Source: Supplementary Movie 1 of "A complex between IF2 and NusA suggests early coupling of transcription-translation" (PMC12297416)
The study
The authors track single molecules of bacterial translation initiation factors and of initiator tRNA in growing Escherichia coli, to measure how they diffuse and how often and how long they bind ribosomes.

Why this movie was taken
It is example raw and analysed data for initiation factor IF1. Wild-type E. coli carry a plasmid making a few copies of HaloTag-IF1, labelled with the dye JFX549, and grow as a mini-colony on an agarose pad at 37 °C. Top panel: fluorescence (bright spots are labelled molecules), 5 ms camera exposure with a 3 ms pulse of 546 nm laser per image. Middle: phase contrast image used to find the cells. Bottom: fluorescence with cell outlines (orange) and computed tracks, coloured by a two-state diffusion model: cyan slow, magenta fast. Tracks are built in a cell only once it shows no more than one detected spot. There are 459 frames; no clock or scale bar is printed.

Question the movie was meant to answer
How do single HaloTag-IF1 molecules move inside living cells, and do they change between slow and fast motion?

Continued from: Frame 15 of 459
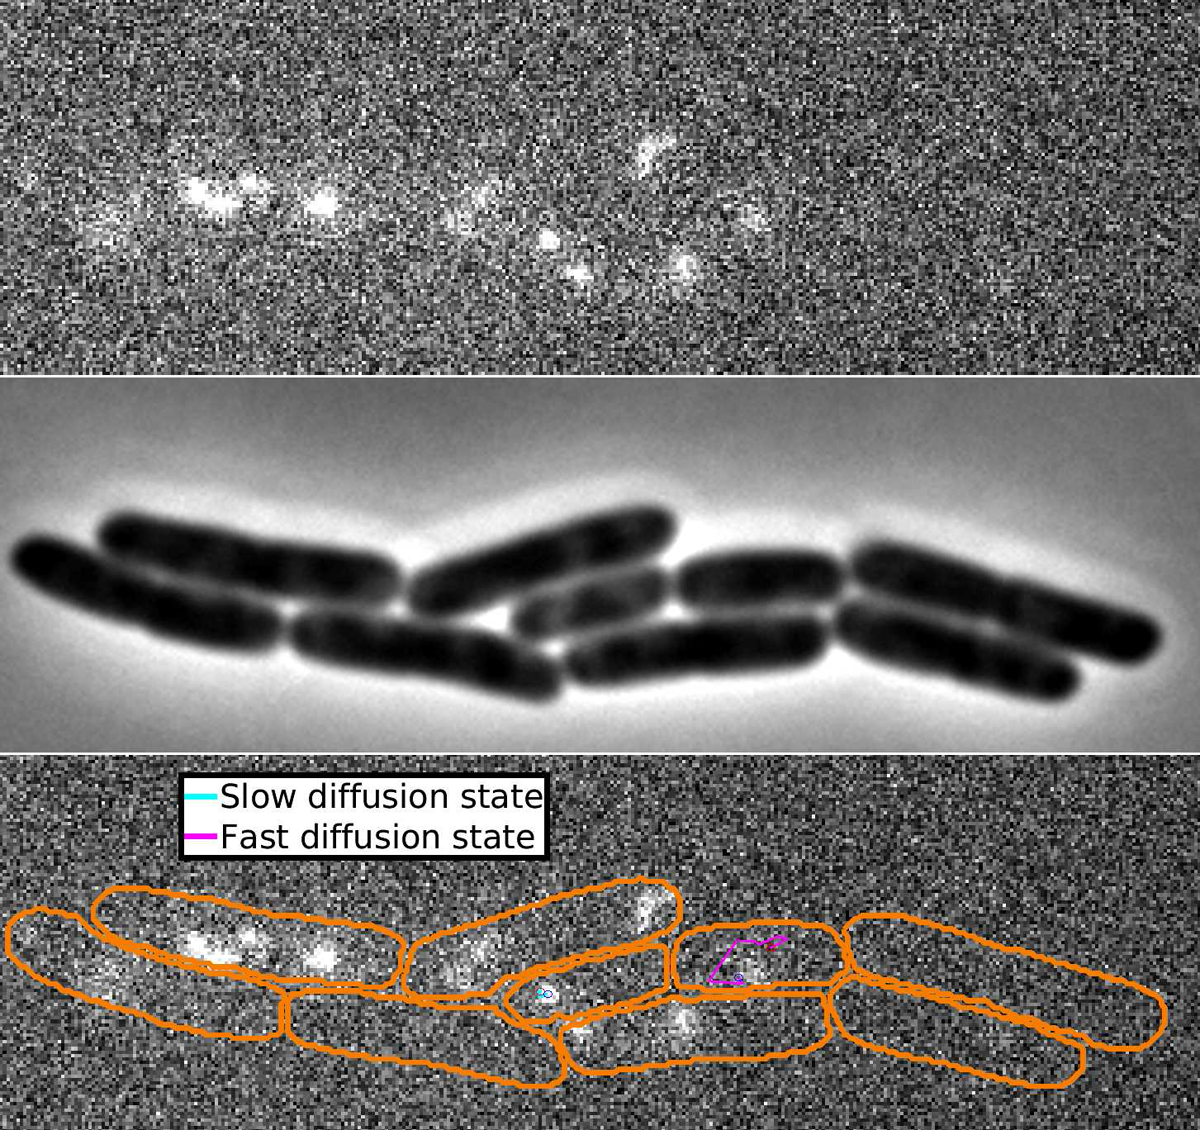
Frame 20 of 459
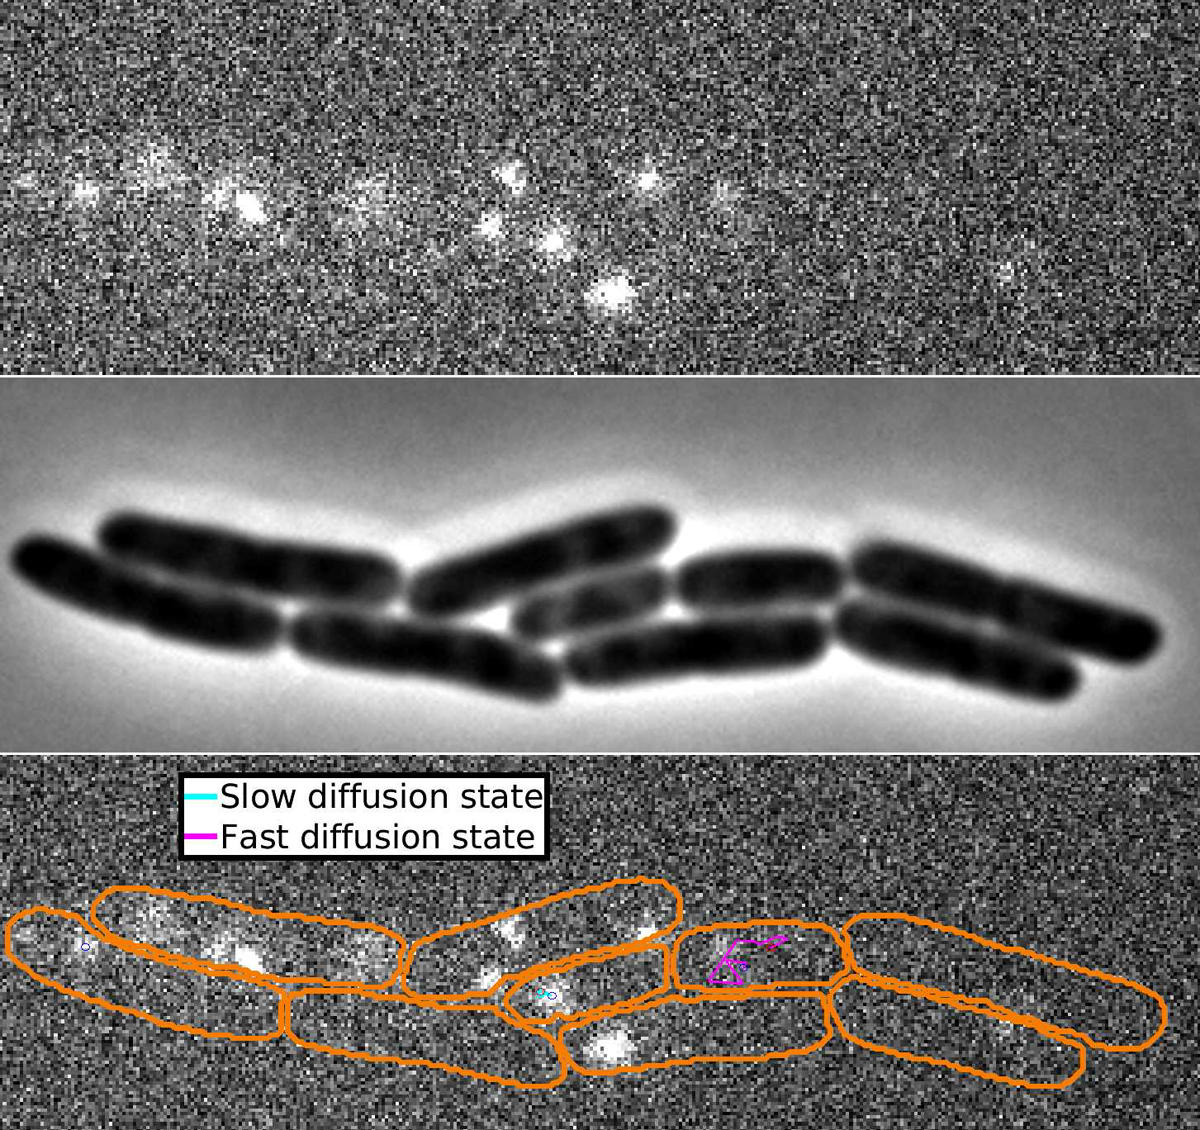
Labelled IF1 is still exchanging places by diffusion, with no slow capture drawn on the tracked fast molecule. In the cell to the right of the short one, IF1 wanders within the half nearer that cell and looks compact one image before fading into a spread signal, with the track fast throughout.

In the short cell, IF1 moves only slightly. Its slow track lengthens a little, as expected if a large complex jiggles locally, though localisation error would also do this.

Below it, the two IF1 molecules converge from opposite sides and overlap as one bright, broad spot. The brightness argues for meeting by chance rather than bleaching.

In the lower left cell, tracking begins, but with no step yet to classify. A second spot at the outer pole has lit in the same place in several of these images while other signal moves about the cell, so it is probably an immobile, flickering molecule or stuck dye rather than a second diffusing IF1.

Faint signal returns intermittently in the lower right-hand cell near the shared wall. If this is the same molecule, its earlier loss was defocus, blur or blinking, not bleaching.

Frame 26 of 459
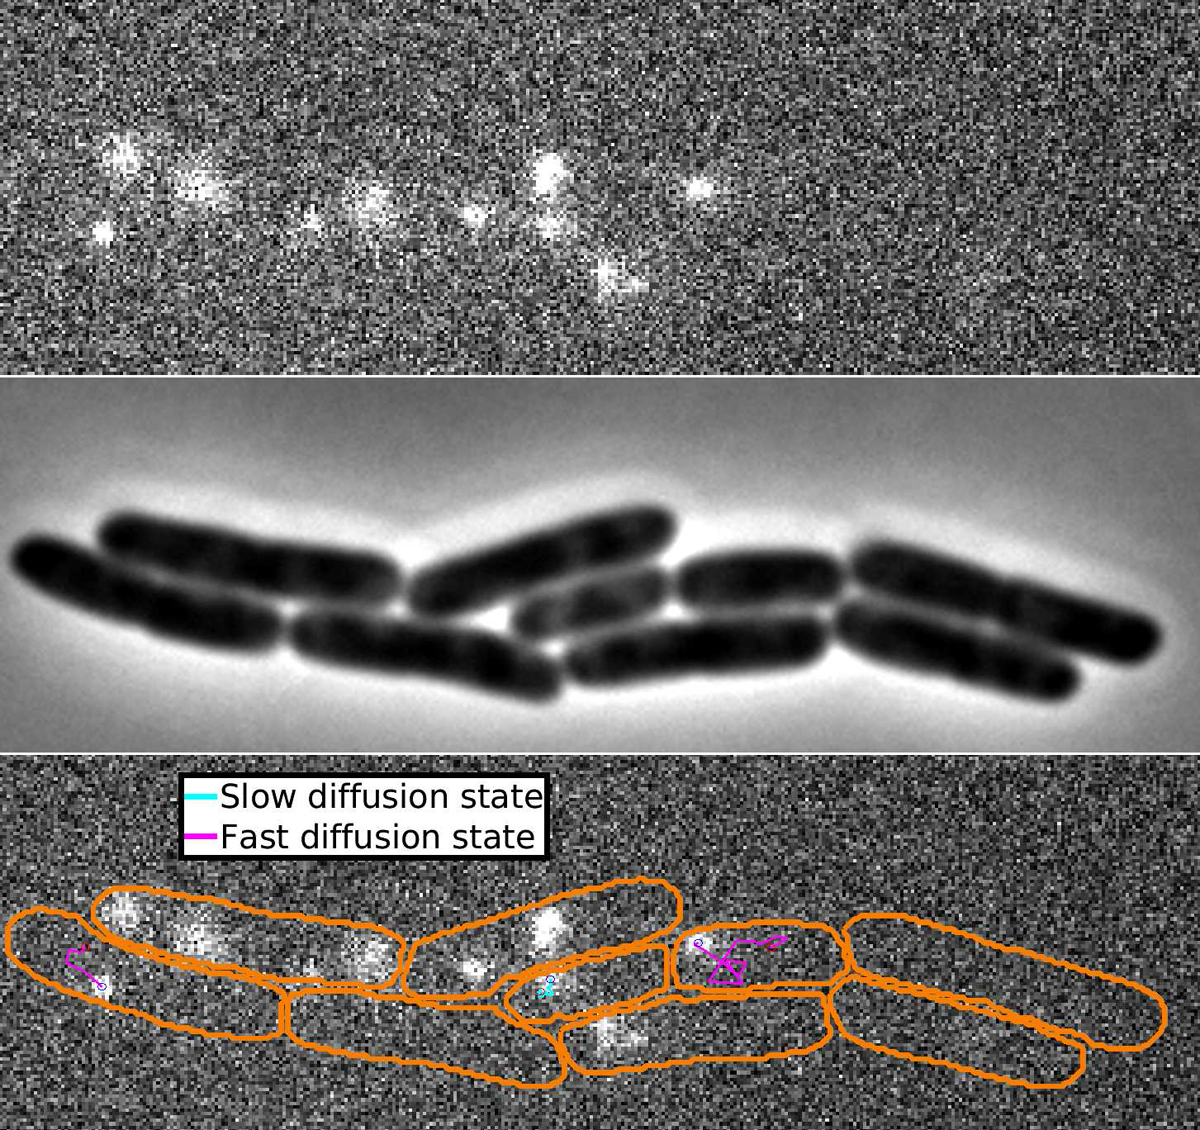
A third tracked IF1 now joins the fast class. In the lower left cell the molecule veers toward the near pole, then doubles back across the width to the opposite wall. This suits IF1 diffusing off the ribosome, and the single spot seen there makes the early links more credible.

In the cell to the right of the short one, IF1 leaves the lower wall for the near pole, then stays compact there with small steps over the last three images. It may have met a 30S subunit, but the pole's closed end and chance could also keep it there, and the model still calls it fast.

The short cell's IF1 jiggles within a small patch, classed slow, though its spot sometimes dims and broadens, so it is not as rigidly fixed as I implied; stray signal from the cell above may contribute.

Below it, the bright spot splits into two IF1 molecules that later meet again, confirming the chance overlap.

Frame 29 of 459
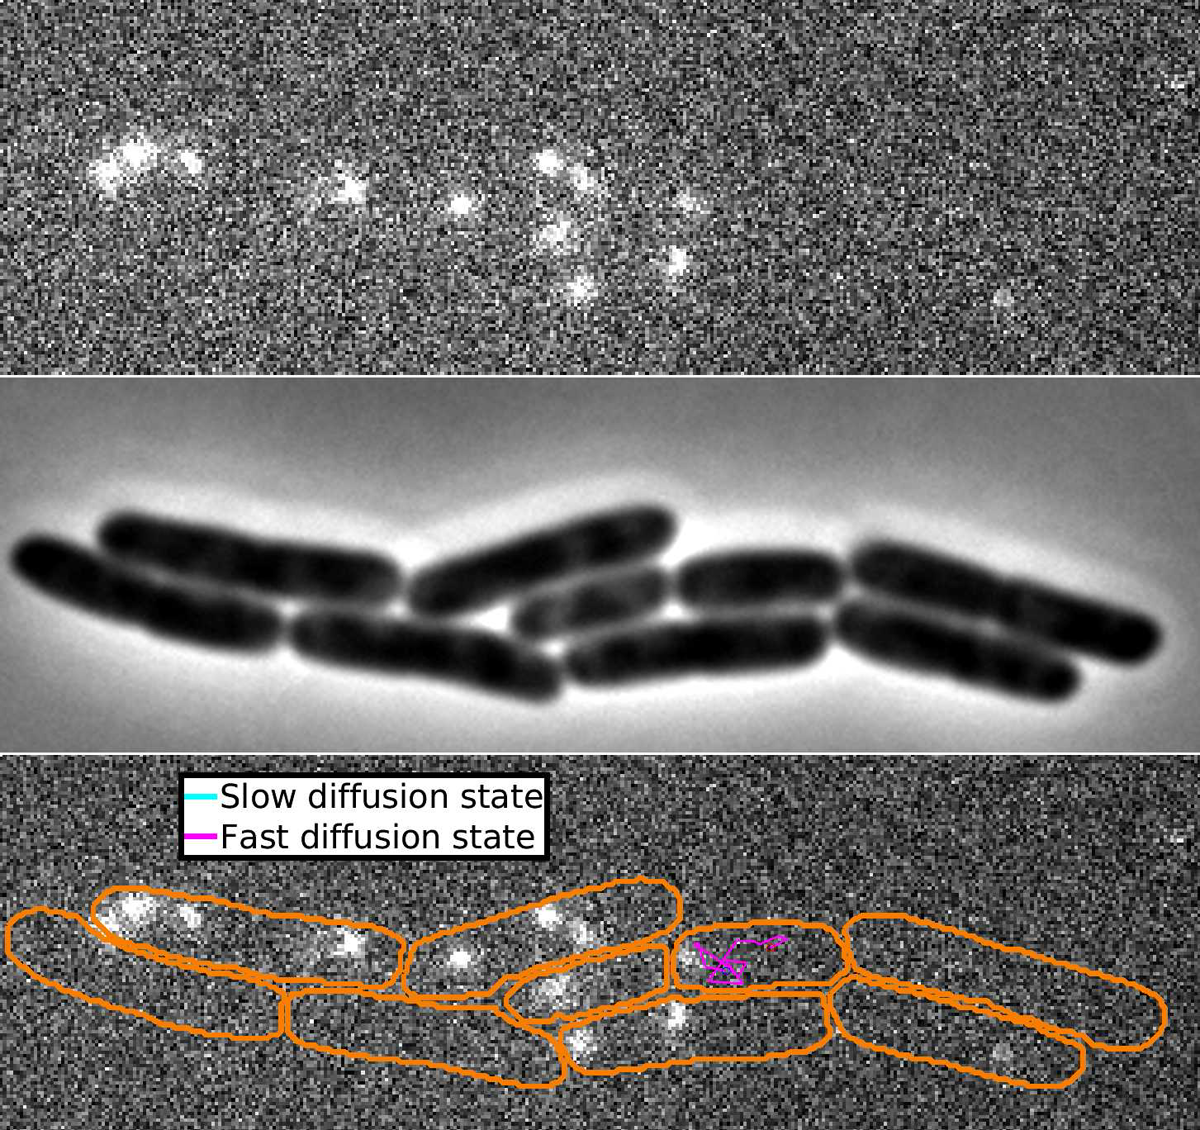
Labelled IF1 keeps redistributing within a few images, as expected for mostly unbound molecules. In the cell to the right of the short one, the compact IF1 at the near pole becomes faint and spread out while staying in that region. This weakens my suggestion of a ribosome encounter there, and its track remains fast.

In the lower left cell, IF1 and its track vanish one image later, with no slow phase first. Bleaching, defocus or blur could explain this; it cannot be read as binding or release.

The short cell's slow track also ends, yet signal persists in the same patch, compact at first and then broader. The lost track therefore does not show that IF1 left a ribosome; detection may simply have failed.

Below it, the two IF1 molecules part, one toward the near pole and the other toward mid-cell. In the cell above, the bright spot resolves into two, revealing at least three molecules there. Faint signal reappears in the lower right-hand cell, possibly the molecule lost earlier.

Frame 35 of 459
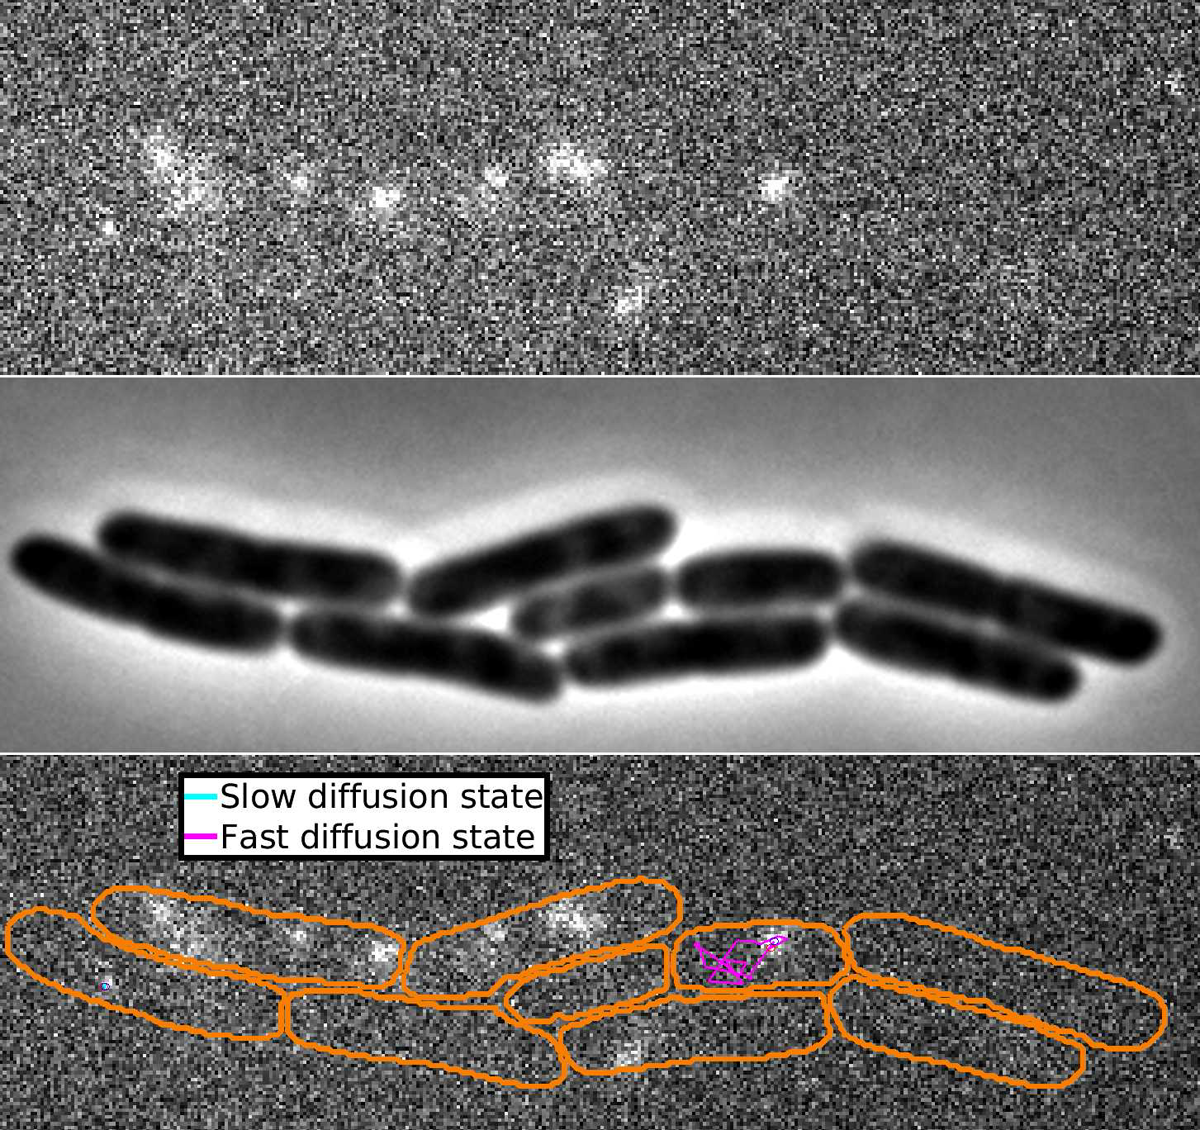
Bleaching is probably now thinning the labelled IF1, while one molecule in the lower left cell offers the best candidate yet for binding. There, a compact spot beside the outer wall holds its place over about six images, and a tiny new track drawn on it is slow, the model's second slow molecule. It lies where the fast IF1 was last seen, so a 30S complex may have captured that molecule. But three dark images separate the two tracks, so a different molecule or stuck dye remains possible.

The short cell's anchored IF1 blurs, then vanishes and stays absent. Bleaching is likeliest, so its disappearance says nothing about how long it was bound.

In the cell to its right, IF1 moves from the near pole to mid-cell, stays compact for three images, smears, then reaches the upper wall. That pause could be a brief encounter, but its track stays fast.

Below the short cell, the mid-cell IF1 also lingers before disappearing, leaving one clear spot near the other end.

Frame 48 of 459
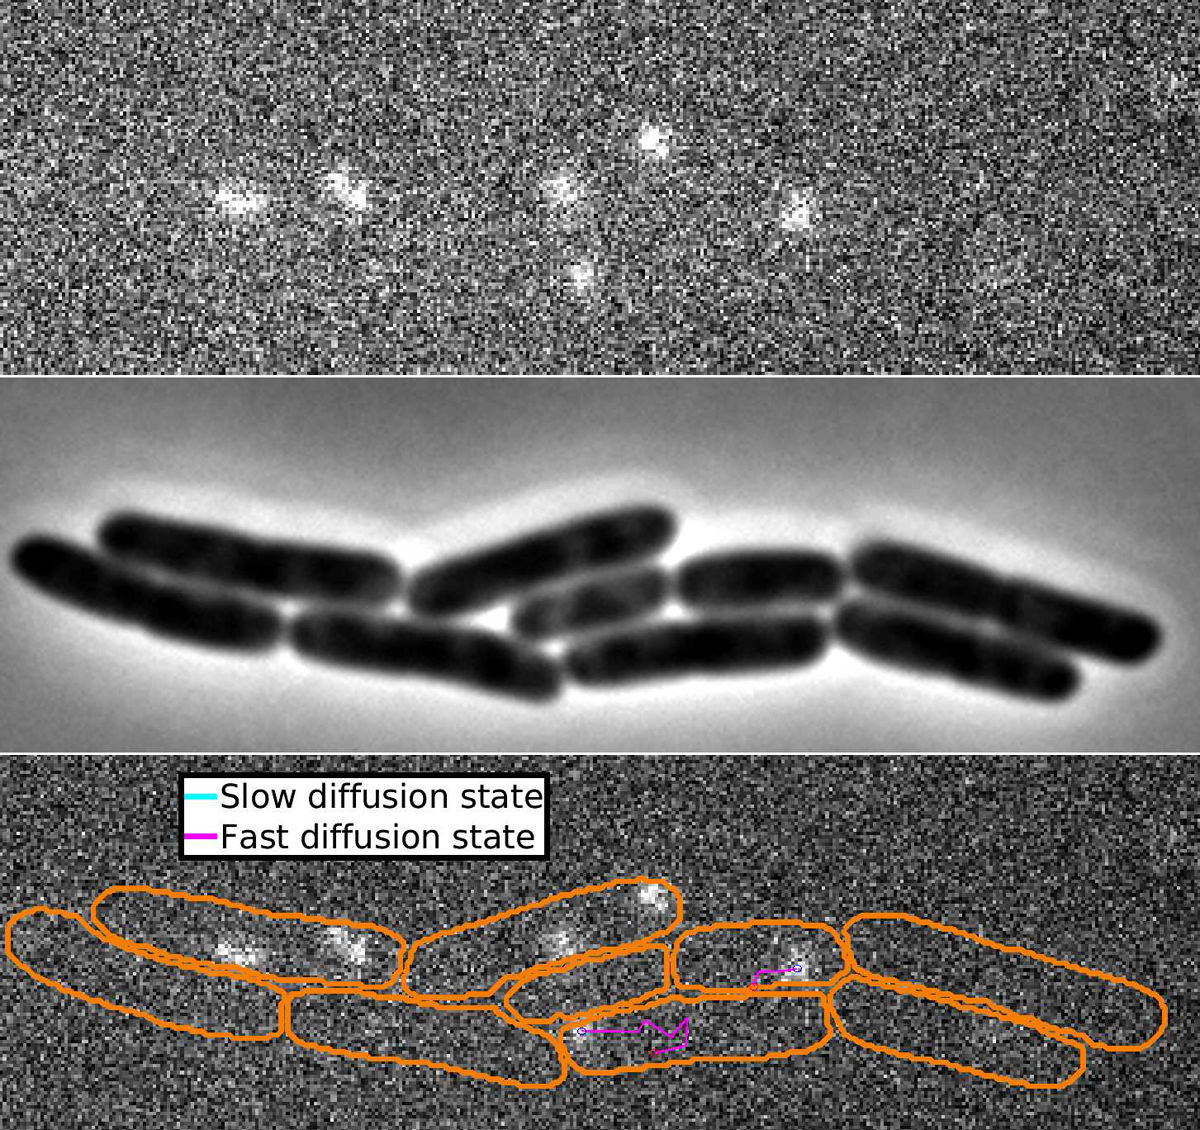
Labelled IF1 remains mostly mobile, and tracking has now opened in the cell below the short one, where a lone molecule is a fourth in the fast class. It wanders from the lower to the upper wall around mid-cell, smears, then makes a long run to the near pole, as an IF1 off the ribosome would.

In the cell above it, the long track ends near the far pole without a slow phase. Signal fades, then returns, and a new fast track starts; this is probably the same molecule, blurred or out of focus.

The lower left cell's compact spot keeps its slow label until its track ends, holds its place for about eighteen images in all, then disappears between one image and the next. Its wander stays within localisation error, so lasting attachment is better supported. Complete stillness suits a heavily loaded mRNA but also stuck dye, and the abrupt loss looks like bleaching, not release from a 30S complex.

A compact IF1 reappears near the middle of the lower right-hand cell and shifts locally for several images without a visible track. The upper left cell and the cell above the short one now show only two clear signals each, consistent with bleaching or overlap.

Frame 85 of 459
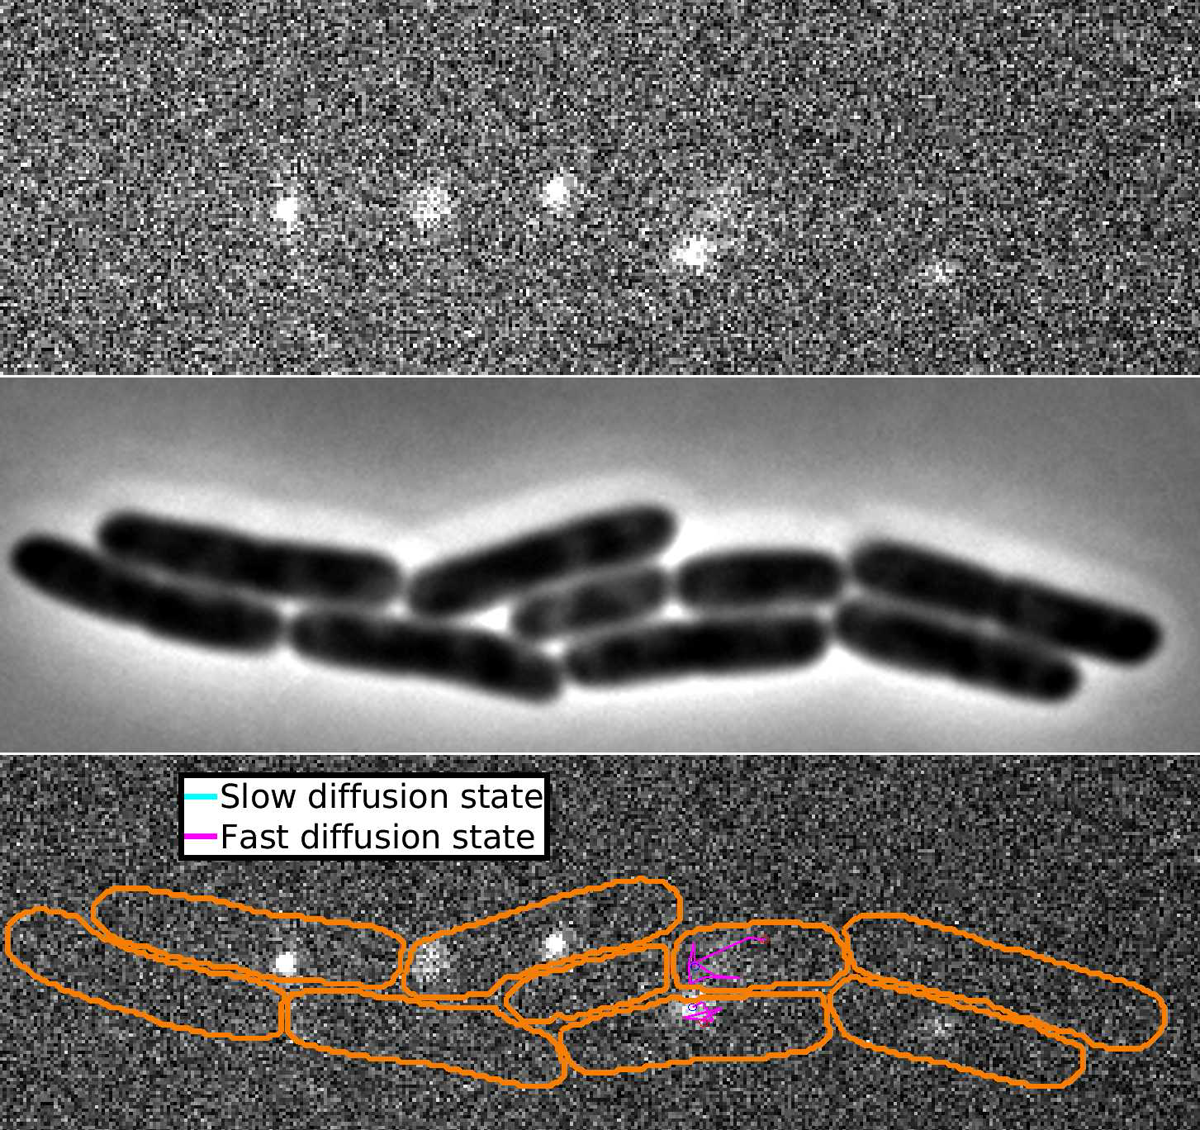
One IF1 in the upper left cell now stops and starts again. A molecule settles near mid-length, holds its place for about nine images while a second IF1 moves around it, and then no spot remains there while one reappears further along the cell. A stop and departure of this kind is what a short 30S encounter would look like, but with two molecules present no track is drawn and their identities could be swapped. One clear spot is left there at the end, through bleaching, blur or overlap.

Elsewhere labelled IF1 keeps diffusing, and every track drawn is fast. In the cell below the short one, the fast track tangles over the half nearer its pole, then ends, and a new one soon begins beside the upper wall nearer mid-cell, probably on the same molecule. A random walk recrosses its own path, so this stay in one half needs no anchoring.

In the cell to the right of the short one, IF1 zigzags along the lower wall, loses its track, then runs from the upper wall to the near pole. The faint IF1 in the lower right-hand cell shifts from beyond mid-cell toward the near pole and earns a tiny fast track. Two molecules keep rearranging above the short cell.

The anchored molecules of the lower left and short cells do not return, favouring bleaching. Near the end, a spot flickers at one fixed point on the lower left cell's outer pole, probably stuck dye.

